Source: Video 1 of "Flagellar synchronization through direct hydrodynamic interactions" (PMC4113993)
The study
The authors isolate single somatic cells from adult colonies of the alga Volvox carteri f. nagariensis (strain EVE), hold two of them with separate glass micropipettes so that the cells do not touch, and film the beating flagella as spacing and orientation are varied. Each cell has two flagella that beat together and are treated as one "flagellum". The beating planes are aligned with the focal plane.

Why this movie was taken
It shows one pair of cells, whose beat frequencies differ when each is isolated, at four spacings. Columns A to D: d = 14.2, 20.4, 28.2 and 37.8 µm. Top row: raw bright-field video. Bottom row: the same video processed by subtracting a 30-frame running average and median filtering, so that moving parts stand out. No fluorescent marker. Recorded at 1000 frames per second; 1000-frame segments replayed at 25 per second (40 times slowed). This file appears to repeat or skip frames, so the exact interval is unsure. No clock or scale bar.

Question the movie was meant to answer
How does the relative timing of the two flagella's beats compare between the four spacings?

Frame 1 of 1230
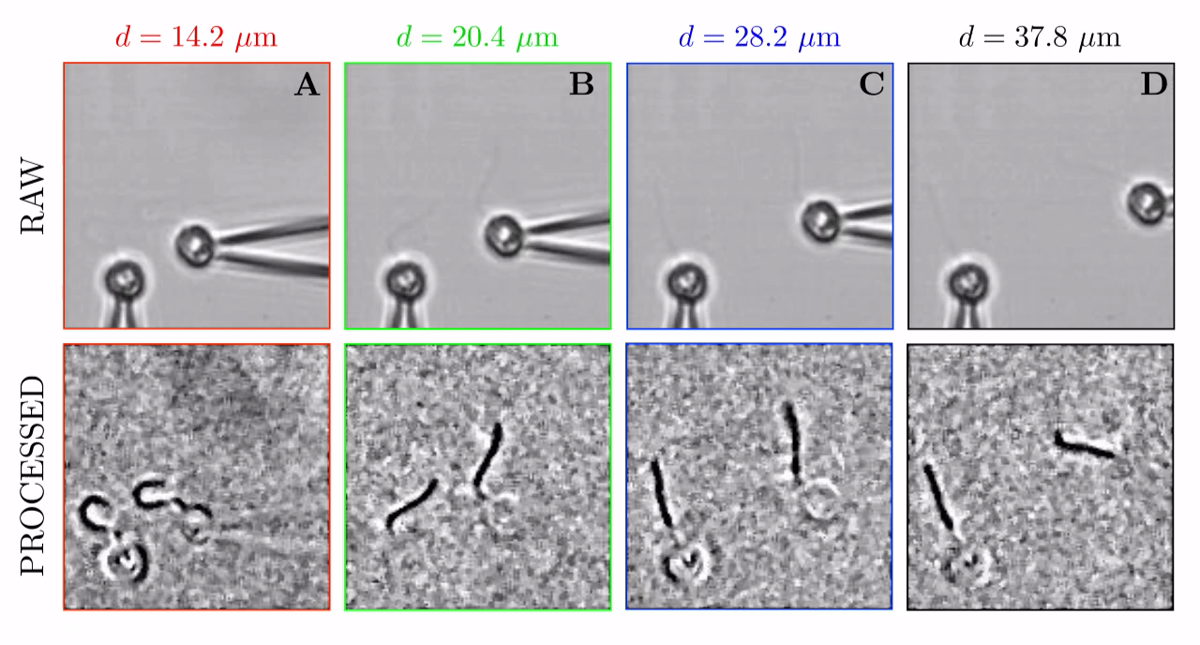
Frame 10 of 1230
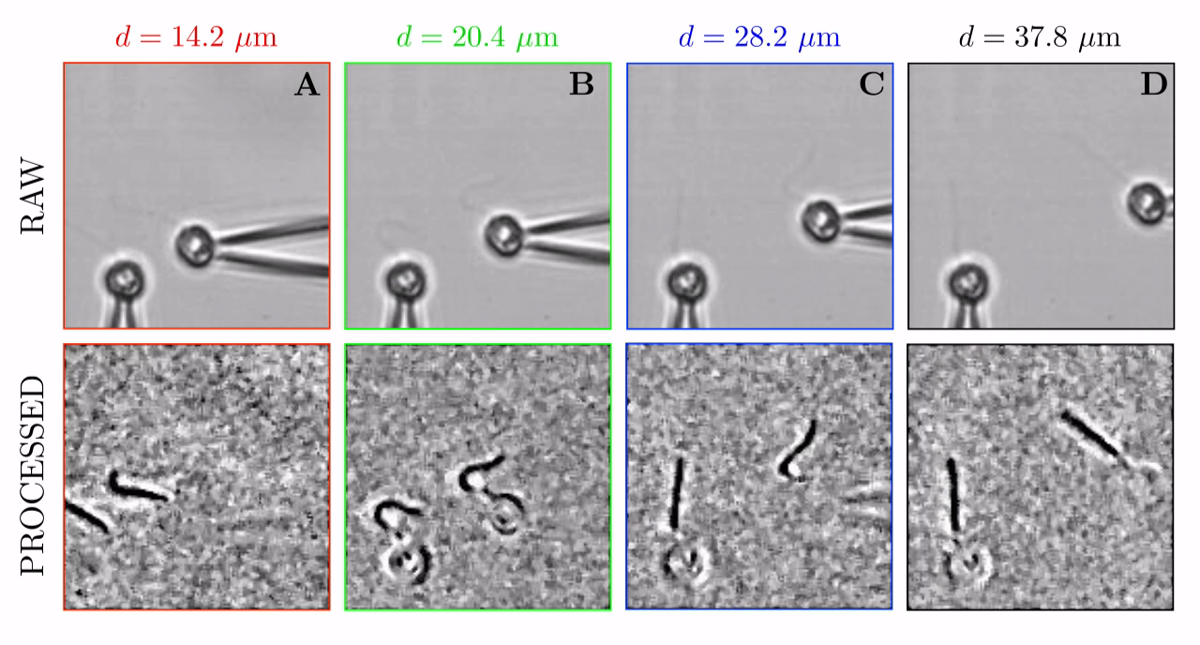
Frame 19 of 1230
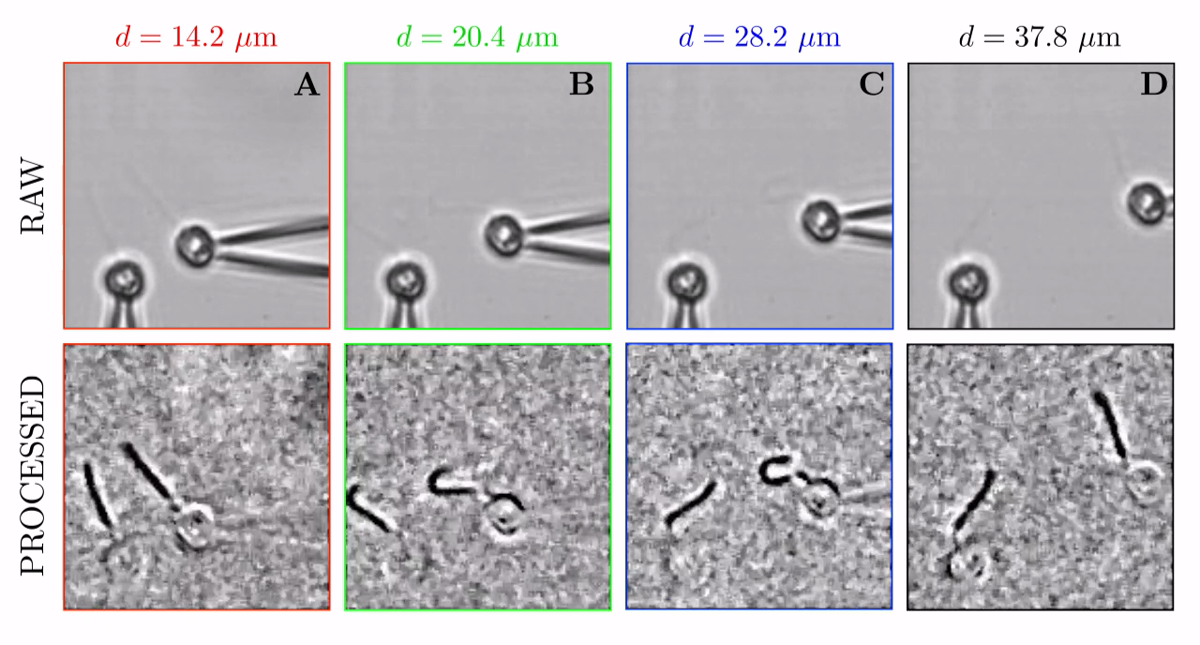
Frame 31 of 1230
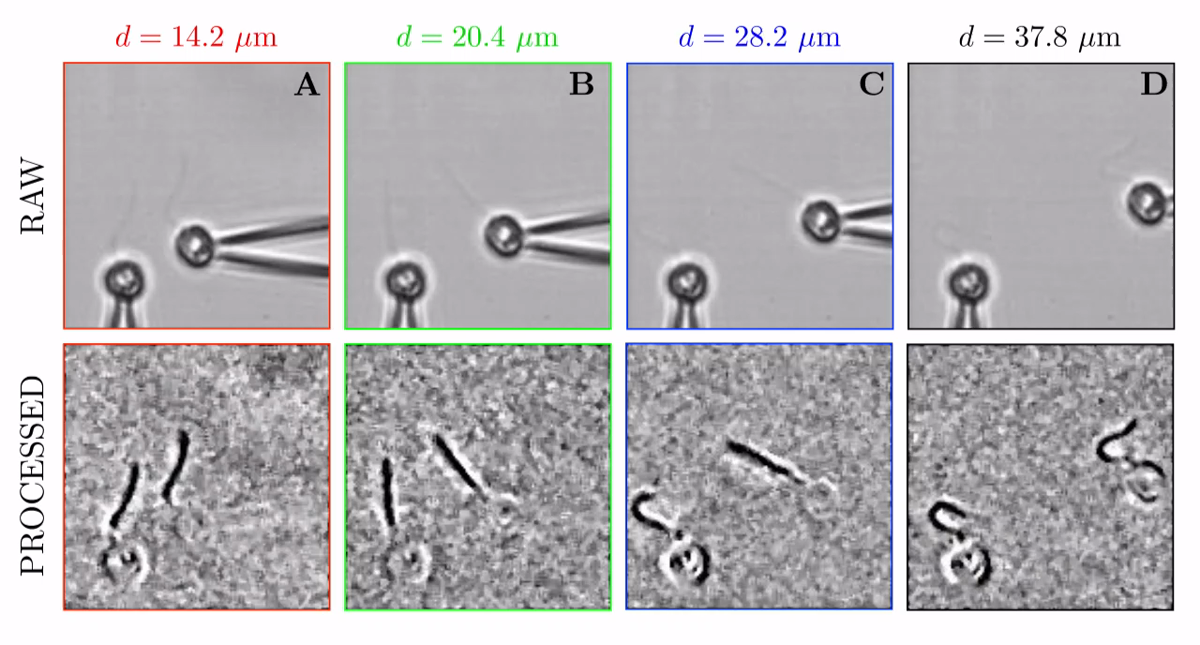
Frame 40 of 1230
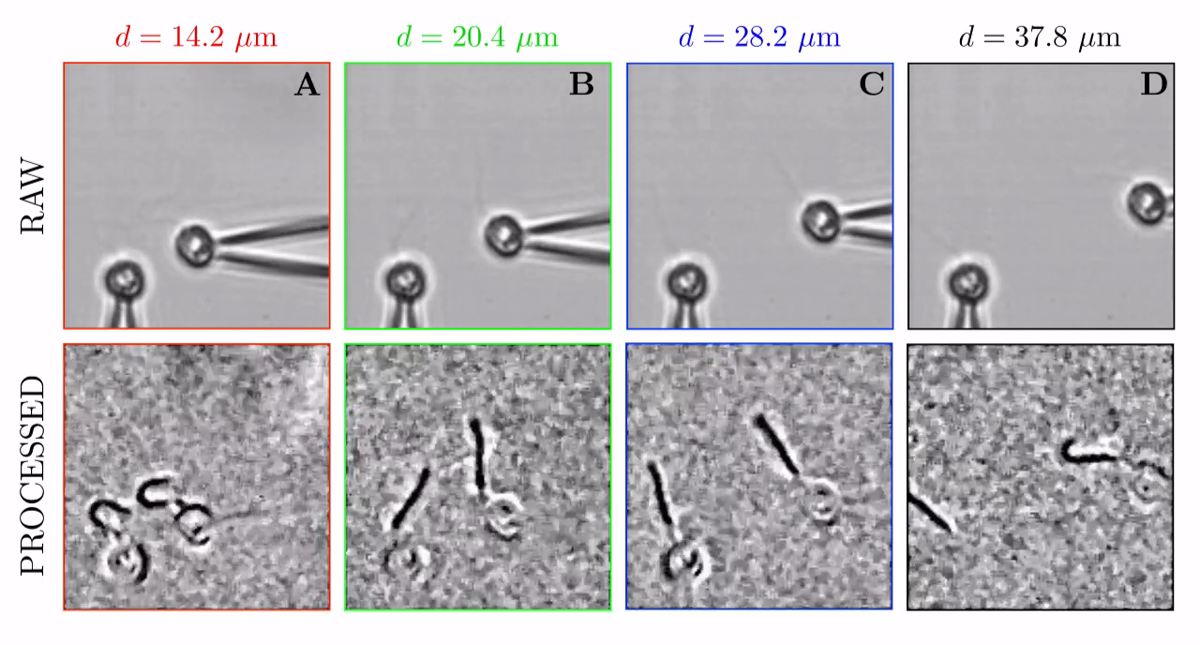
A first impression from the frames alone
Locking is lost more abruptly than simple distance-weakened coupling with a fixed mismatch predicts. At 20.4 µm the cells stay within about a sixth of a beat, with an average offset close to zero, and never slip. At 28.2 and 37.8 µm the left cell gains nearly two beats, at almost the same mean rate. In the simplest phase model (Adler-type), an average lag near zero at 20.4 µm means coupling well above the mismatch. Coupling falling only as 1/d would then still exceed the mismatch at 28.2 µm and perhaps at 37.8 µm. Where slipping does occur, it should be clearly slower at 28.2 than at 37.8 µm, which is not seen. Possible causes (inference): the mismatch changed between recordings, coupling falls faster than 1/d, noise drives the slips, or the preferred phase is not zero so the small lag understates the strain.

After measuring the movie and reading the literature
One-second clips exaggerate a sudden loss of synchrony
In these one-second clips of one algal cell pair the flagella look locked at 20 µm and equally unlocked at 28 and 38 µm, but the paper's 100-second records of the same pair show slipping already at 20 µm and more slipping at each wider spacing, so the abrupt jump comes from short sampling.

Two separately held Volvox cells influence each other only through water. From one pair and four one-second clips, the first reader argued that locking is lost too abruptly for coupling falling as 1/d.

What speaks against a tidy answer comes first. No stationary phase model I ran fits everything: clip-like triples arise in only 2-6% of draws, some slipping is predicted at 14.2 µm where none is plotted, and the measured lags are missed. Causes cannot be tested without raw long records and isolated frequencies.

The pixels bear out the description in 4 of 4 panels and by two signals. There is no slip at 20.4 µm (range -0.19 to +0.17 beat), and gains of 1.7 and 1.8 beats at the wider spacings, near 1.8 and 1.9-2.0 per second. Mean lag at 20.4 µm is about +0.04 beat.

The inference fails because each clip is about a hundredth of a record. Figure 1C plots all four records for this pair. By eye, slip rates are 0, 0.9, 1.6 and 2.6 per second. Locking is already broken at 20.4 µm, and slipping is slower at 28.2 than at 37.8 µm. In the first 20 s of that plot, 20.4 µm is locked and the other two curves nearly overlap, so short samples like these clips are present in the real data. This needs no model.

Does 1/d with one mismatch suffice? For mean rates, roughly: 0.06, 0.74, 1.82, 2.53 per second, though with coupling above the published value. Steeper decay fits comparably, so four rates do not fix the exponent. The authors' claim of 1/L rests on their 11 pairs (Figure 5A), and they say noise rounds and shifts the threshold (Figure 5C).

Two side suggestions survive as inference. At 14.2 µm the faster cell lags by about 0.07 beat, so zero lag is not a safe sign of low strain; a non-zero preferred phase is expected in theory, but zero is uncertain by about 0.03 between tilted cells. And constant mismatch with white noise gave the initial 20 s lock at 20.4 µm in none of 400 simulated records at each of three settings; a wandering mismatch gave it in up to 8%. Slow frequency memory is known in Chlamydomonas.

The abrupt jump is a sampling artefact, answered by the paper's own figure. What remains, how steady one pair's mismatch is, is modest and untested.

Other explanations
1. Coupling falls faster than 1/d: not required, not excluded. Exponents 1, 1.5, 2 and 3 fit the four mean rates with squared error 0.049, 0.081, 0.133, 0.244; steeper fits do better at 14.2 µm (0.06, 0.02, 0.00 against 0.13/s), worse elsewhere. Figure 5A supports 1/L over 11 pairs, with scatter; this pair's inferred symbol is not steeper. About 10%.
2. Noise contributes to slips: supported by the paper's statement and by its extracted parameters, which put coupling above mismatch at 28.2 and 37.8 µm. Against: those parameters give 0.40, 0.79, 1.23/s, about half of Figure 1C (symbol and values read by eye). About 75%.
3. Mismatch varies in time: in 0 of 400 simulated records per setting (3 settings) did constant mismatch with white noise give either the first 22 s with <=3 slips or a 27 s run of about 48 slips. Six wandering-mismatch settings gave these in 0-8% and 0-32%, so it is better, not a good fit. Only 1 plotted record was tested. Both cells were about 1.3-1.5 Hz faster in C than D, but that common shift is not itself mismatch. About 60%.
4. Preferred phase not zero: the faster cell lags at 14.2 µm (-0.07), 1 record; cells are tilted about 31 degrees, so zero is partly definitional. About 50%.
5. Tracking or repeated-frame artefact: <5%; two signals agree in 4 of 4 panels.

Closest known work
Nearest: PMC4113993 (source, read): same pair, same spacings, full records, stochastic Adler fits, 1/L coupling. It already shows graded slipping, so nothing of the headline claim is left as new. Left over, untested: slow mismatch wander in 1 plotted record.
PMC4114168 (Insight, opened): with distance, synchrony first becomes imperfect, with extra beats, then breaks down; 1/L plus noise.
PMC3973360 (opened at passages): slips and a constant phase lag in Chlamydomonas, noisy coupled oscillators; flagella share a cell, no distance series.
PMC7616081 (opened at passages): Chlamydomonas interbeat intervals correlated over hundreds of beats; same kind of wander, not separate cells.
PMC4528573 (opened at passages): model rotor pairs lock at a non-zero phase that depends on spacing and angle; theory near a wall.

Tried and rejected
Untrimmed end-to-end phase: filter edges add false jumps. First simulation returned nothing, replaced by a check. Video 2 as a control: no pair, not analysed beyond inspection. Exact slip times from Figure 1C not attempted; values by eye. Wider parameter grid did not remove the misfit at 14.2 µm or the grid-edge noise value for 1/L. Stationary models as a full account of the clips: rejected as incomplete (joint probability 2-6%).

